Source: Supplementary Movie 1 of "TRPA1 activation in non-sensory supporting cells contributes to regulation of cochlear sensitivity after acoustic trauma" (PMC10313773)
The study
The authors ask what the ion channel TRPA1 does in the mouse cochlea. They apply TRPA1 agonists to the sensory epithelium, which contains inner and outer hair cells and several types of non-sensory supporting cells, and compare wild-type mice with mice lacking TRPA1.

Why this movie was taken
It is part of the basic test of which cells react to an agonist. A P7 wild-type cochlear explant, loaded with the calcium dye fura-2, receives one local puff of 200 µM 4-hydroxynonenal (4-HNE, a lipid peroxidation product that activates TRPA1) from a pipette above the apical side of the tissue. A white arrow marks the puff's position, direction and duration. Single panel, pseudocolour: each pixel is the 340/380 nm fura-2 ratio divided by its pre-stimulus average, so values near 1 (dark/blue end) mean no change and warmer colours mean higher cytosolic calcium. Cell types are not labelled in the frames seen. Frame interval and scale are not known here; 99 frames.

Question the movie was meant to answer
Does cytosolic calcium change in the epithelium around a puff of 4-HNE, and if so where, when and for how long?

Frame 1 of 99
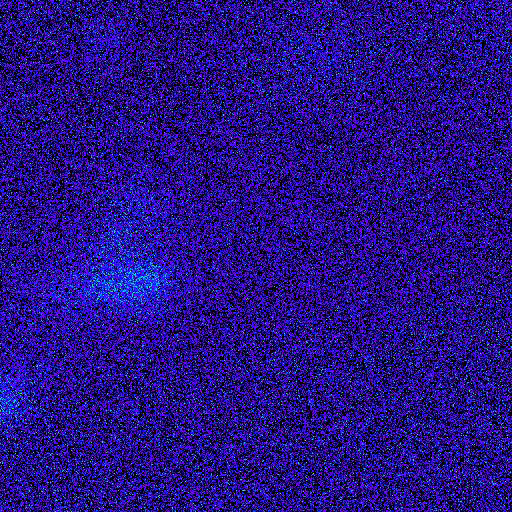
The organ of Corti at P7, before hearing onset, is a sheet of inner and outer hair cells held among supporting cells, with Kölliker's organ on the inner side. From other work, its supporting cells are coupled by gap junctions and spontaneously release ATP, which acts on purinergic receptors to raise calcium, partly from internal stores, and drives bursts of inner hair cell activity [PMC3408374, PMC4156998]. TRPA1 is a calcium-permeable cation channel opened when electrophiles such as 4-HNE modify its cysteines. A puff will therefore test which cells admit calcium directly, and whether they pass a signal to neighbours.

The epithelium is now unstimulated, as no puff arrow is present, and most of it sits near its resting fura-2 ratio. It is not completely quiet: one diffuse patch, probably spanning several cells, is modestly above its own pre-stimulus average, with a fainter extension to one side and a second small patch at the field's edge. These could be spontaneous, ATP-driven supporting-cell transients, or a steadier local elevation; one frame cannot show whether they are rising, fading or holding, and cell identity is unmarked. Because pixel noise hides cell outlines and activity is present without a puff, a 4-HNE response must stand out from it in location, size or duration.

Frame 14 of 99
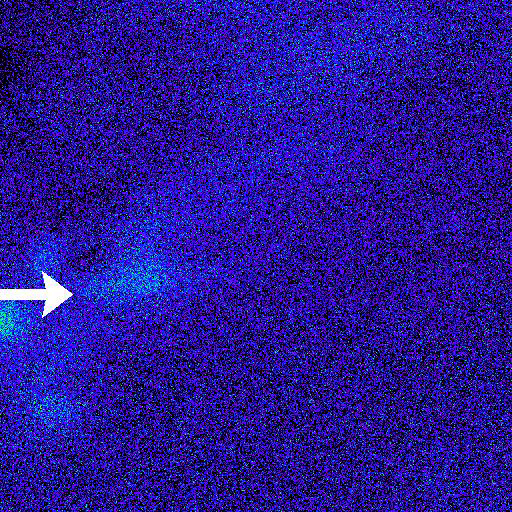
Cells beside the pipette have begun to raise their calcium as 4-HNE arrives, but the epithelium as a whole has not yet responded. The puff starts at frame 9 and is still on. A compact focus next to the stream is already visible in that first frame and is the strongest signal by frame 10. A weaker neighbouring focus builds by frame 12, and a third, faint one appears by frame 14, while tissue ahead of the jet shows no new rise. These cells may be the first in which TRPA1 opens, but an onset within one frame suits fluid shear releasing ATP just as well, and spontaneous activity could do the same. The edge patch in frame 1 faded before the puff, so foci here are not unique to agonist.

The main patch has held its place and level throughout, so it is a sustained elevation over these frames rather than a brief transient. Because it stays above its own pre-stimulus average in every frame before the puff, that average probably includes quieter moments not shown, and its rise began earlier. It lies just ahead of the pipette, so a slow leak of agonist is possible, as is resting activity. The faint oblique band leading from it, perhaps along coupled supporting cells, also began before the puff and cannot be credited to it.

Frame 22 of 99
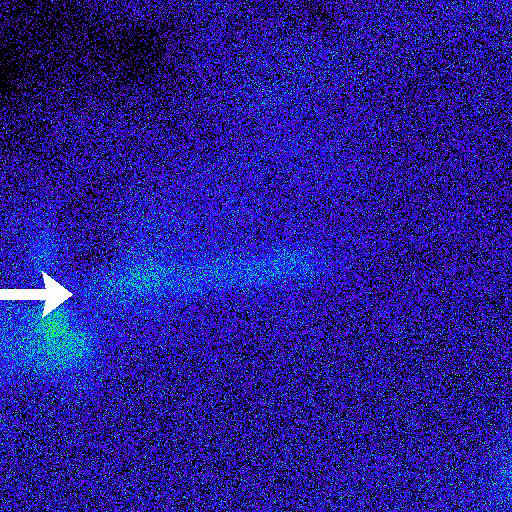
Cells near the pipette now answer in two ways while 4-HNE is still flowing: a strong calcium transient beside the stream, and a weaker narrow rise that lengthens away from it. The transient appears by frame 17, peaks around frames 18-19 and is already falling by frame 22, so calcium clearance, store depletion or channel desensitisation may be outpacing entry. The narrow rise extends from the pre-existing patch, quickly until frame 17 and then more slowly. This could be agonist carried along the jet, or a signal passed along a row of coupled supporting cells. A diffuse rise flanking the patch also swells and fades.

The early foci beside the pipette did not behave alike. The weak neighbouring one has gone by frame 17 and the first is swallowed by the larger transient, while the third brightens to a peak at about frame 17 and is only partly faded by frame 22. They are therefore weak evidence for sustained channel opening. A faint new rise at the far edge lies well away from the jet and may be spontaneous. One distant region falls below baseline, perhaps because an earlier elevation ended or the tissue shifted.

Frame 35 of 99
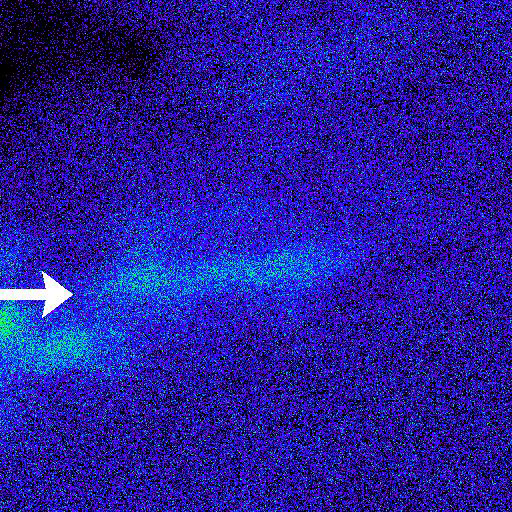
Cells around the puff now separate into two calcium behaviours while 4-HNE is still flowing. The narrow band ahead of the jet holds its elevation and strengthens slowly, its far end now about matching the original patch and its length only slightly greater. Such a plateau fits continued entry, perhaps through TRPA1, or sustained store-operated entry. Its oblique, bounded course looks more like a row of cells than a spreading plume, though identity remains unmarked.

Beside the pipette, calcium instead rises in repeated bouts: activity shifts away from the stream by frames 24-26, fades by 29, returns by 33 and then appears at the field's edge by 35. The fall I attributed to clearance, depletion or desensitisation was therefore one phase of recurring activity. ATP release with store discharge and refilling could produce this.

The far-edge rise becomes a travelling transient, moving inward by frame 26 and nearly gone by 31; its distance from the jet favours spontaneous ATP signalling.

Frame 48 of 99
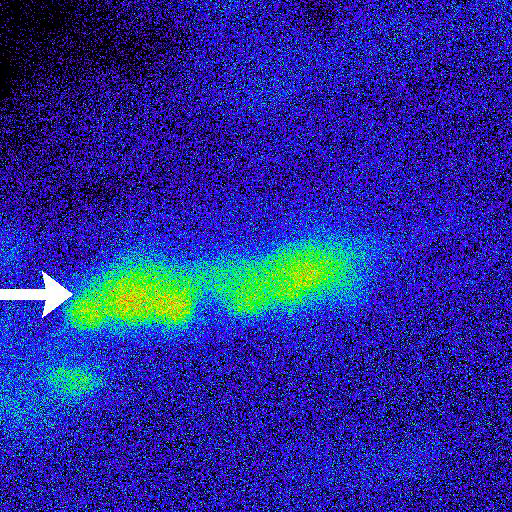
Cells along the band ahead of the jet now mount the strongest calcium response so far, while 4-HNE is still flowing; the plateau I described at frame 35 was therefore only a prelude. The far end brightens first, by frame 39, and the end near the pipette follows by frame 41. Both keep climbing and broaden to one side of the original narrow strip, where cells join in abrupt-edged blocks by frames 46-48. The strong response is thus not just the same strip getting brighter: it recruits a row of cells alongside it.

Two separated foci filling toward each other do not fit a single wave or plume front sweeping from the pipette. More likely, sensitive cells pass a threshold at different times as 4-HNE modification of TRPA1 accumulates; store release, ATP or gap-junction signalling could then recruit neighbours. The movie's legend names the responders as Hensen's cells, supporting cells lateral to the outer hair cells, although nothing in the image marks them. Whether the early strip is the same cell type is not shown.

Activity beside the pipette weakens by frame 44, then a small new focus appears there by frame 48. Two brief transients cross distant tissue, one entering by frame 39 and fading by 44, the next peaking near 46, leaving little elevation behind, as spontaneous ATP waves do.

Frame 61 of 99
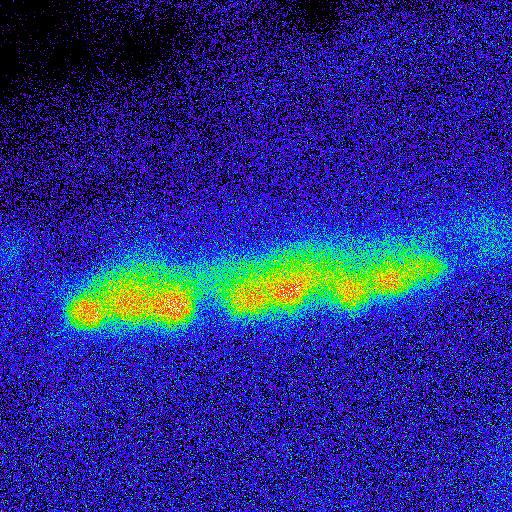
Hensen's cells farther along the row are now recruited into the response, and those already responding hold or raise their calcium rather than recovering. The active front advances quickly away from the pipette from frame 50 to 55, then stalls while its newest cells keep climbing. Discrete, roughly regularly spaced foci along one side suggest individual cells or small groups. The early narrow strip runs along the other side of them as a weaker, continuous rise.

This outward, stepwise recruitment suggests that a signal is now spreading between cells, in addition to separate cells crossing threshold; ATP or gap junctions could carry it, though 4-HNE drifting downstream would advance the same way. A gap between the two blocks stays only partly filled, although the flanking strip crosses it, so not every cell in the path responds equally.

The puff ends after frame 60, with no fall yet, as expected if covalent modification keeps TRPA1 open, although residual agonist or store-operated entry would also fit. The focus beside the pipette fades by frame 52, and a small patch flanking the band comes and goes around frame 51, so brief transients remain distinct from this sustained response. A faint rise is building beyond the front.

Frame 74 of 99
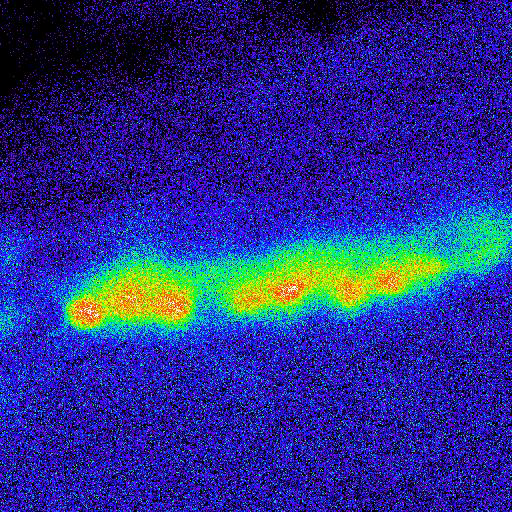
The responding Hensen's cells keep their calcium high well after 4-HNE delivery has stopped, so the response no longer depends on the jet. The band does not recover between frames 61 and 74: its foci stay in place and several brighten slightly, including the isolated one at the end near the pipette. Persistent TRPA1 opening through covalent modification fits, but so do residual agonist, store-operated entry or impaired calcium extrusion, and near-saturated fura-2 could hide further rises.

Recruitment has not ended either. Cells beyond the stalled front climb slowly and steadily until they join the band, while the gap between its blocks fills a little more. This gradual rise looks more like accumulating entry or slow signalling than a fast ATP wave.

Elsewhere, a transient enters from the far edge, shifts through distant tissue by frame 65 and is gone by 70; a bulge flanking the band also swells and subsides. Those cells can thus still clear calcium, so strong, lasting elevation is confined to the band, apart from a weak steady patch at the field's edge beside the pipette. A persistent response in one row beside cells that recover fits a property of Hensen's cells themselves, such as more TRPA1 or weaker calcium extrusion, but this movie does not show which.

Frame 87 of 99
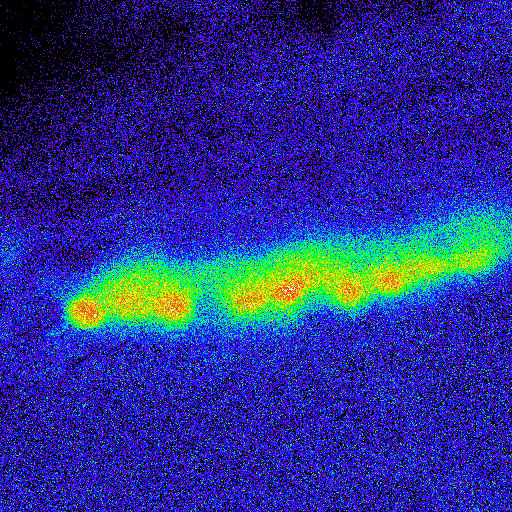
Calcium is still spreading to the far end of the row, while many cells loaded earlier show a slight first easing. Beyond the old front, a diffuse rise strengthens along one side from about frame 78 and forms a discrete focus by frames 85-87, in line with the others. Recruitment this long after the puff supports slow signalling between neighbours or delayed TRPA1 opening by lingering 4-HNE, rather than direct drive by the jet.

In the block near the pipette, the middle focus dims most and the end focus nearly as much, while some foci across the gap ease less and others not at all. My statement that the band does not recover therefore needs softening: clearance may be starting to exceed entry in these cells, although most remain high.

Brief transients run along the band's flank meanwhile. One swells beside the gap at frames 76-78, briefly lifting the gap's own calcium, and moves toward the pipette by frame 80; another arises on the other side of the gap at frames 83-85 and has largely gone by 87-88. Flanking cells still signal briefly and clear calcium, probably through ATP-driven store release, beside neighbours that stay loaded. The gap itself remains only partly recruited.

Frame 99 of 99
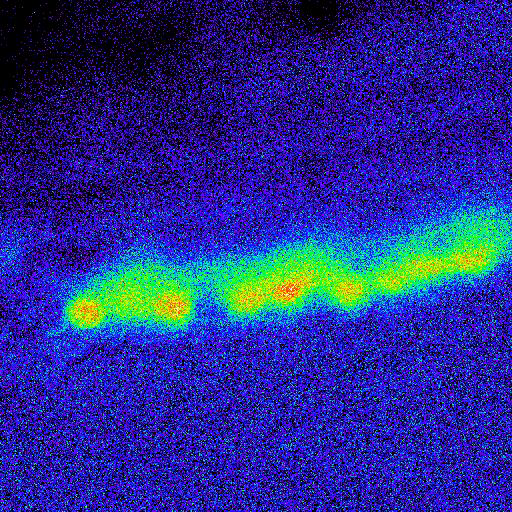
Recovery now spreads through much of the band while its farthest cells are still loading calcium. Between frames 87 and 99, the middle focus near the pipette loses most of its prominence, the end focus dims gradually, and a focus much farther along falls clearly. The farthest focus instead strengthens a little, its neighbour holds level, and the strongest cell beyond the gap dims only slightly. Decay therefore does not simply follow distance from the pipette; cells probably differ in TRPA1 desensitisation, residual 4-HNE or pump-driven clearance. The gap declines only modestly and stays well above rest, so its cells were weakly loaded but have not recovered either.

No strong new transient stands out along the flanks, only a faint rise around frame 91. Distant tissue on one side sits a little further below baseline while that on the other remains slightly above it. Opposite offsets on the two sides could come from a slow optical or tissue drift, so they are weak evidence for calcium change.

4-HNE delivery was thus followed by a delayed, localised calcium rise that spread cell by cell and outlasted the puff, with most of the band still elevated as recording ends. This wild-type movie alone cannot assign it to TRPA1; that needs the knockout comparison.

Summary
The P7 epithelium has at least two calcium behaviours. Before the puff, most cells are near rest, with a sustained patch just ahead of the pipette and weaker activity elsewhere (frames 1-8). 4-HNE flows from frame 9 to 60. Cells beside the pipette answer with recurring, short-lived rises (frames 9-52). A narrow strip ahead of the jet gains calcium weakly (frames 17-35); from about frame 39 its two ends brighten separately, and by frames 46-48 a row of discrete cells alongside the strip loads strongly. Recruitment then runs outward along the row, quickly at frames 50-55 and more slowly afterwards. Calcium stays high after the puff (frame 74). By frame 99 several foci have partly recovered while the farthest has only recently loaded. Distant and flanking cells show brief, recovering transients throughout.

The movie's legend names the responders as Hensen's cells; the image itself does not mark them. From other work, 4-HNE covalently opens TRPA1, a calcium-permeable channel [PMC10975152], and cochlear supporting cells signal through ATP and gap junctions [PMC3408374]. Slow direct entry into sensitive cells plus signalling to neighbours probably explains the delay, spread and persistence.

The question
Yes: cytosolic calcium rises around the puff. The main response occupies a narrow band starting at the jet and extending away from it, rather than the whole epithelium. It is weak by frame 22, strong by frame 48, extended by frame 74, and still elevated in most of the band at frame 99, about 40 frames after delivery stops. Where and when, in frames, are therefore clear. Duration is only a minimum, because recovery is incomplete and the frame interval is unknown. Causation is answered partly: a patch at the start of the band was raised before the puff, there is no vehicle puff here, and one wild-type explant cannot show that TRPA1 is required.

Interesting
1. The band loads in blocks separated by a gap that fills only weakly (frames 48-99), even though the early strip runs unbroken past it. Gap cells may have less TRPA1, be poorly coupled or be damaged. The gap is clear; its cause is uncertain. Mark cell types and TRPA1 expression afterwards, and test dye coupling.

2. Distant cells join after the puff ends, by frames 74 and 85-99. This could be relayed signalling or delayed action of drifting 4-HNE. Late recruitment is certain. In the paper's second movie (P1, 400 µM), the Hensen's cell response also spreads back against the jet after the first puff, which favours a relay, though diffusing agonist is not excluded. Block purinergic receptors or gap junctions, wash the bath, reverse the flow, or add a TRPA1 blocker after the puff.

3. Foci recover in an order that does not follow distance from the pipette: the middle focus near the pipette fades most in its block, a focus far along the row falls clearly, and cells between them stay high (frames 74-99). Cells may differ in calcium extrusion, channel desensitisation or 4-HNE detoxification. The difference is fairly clear, though ratio saturation could distort it. Inhibit calcium pumps or aldehyde dehydrogenase, and use a lower-affinity dye.

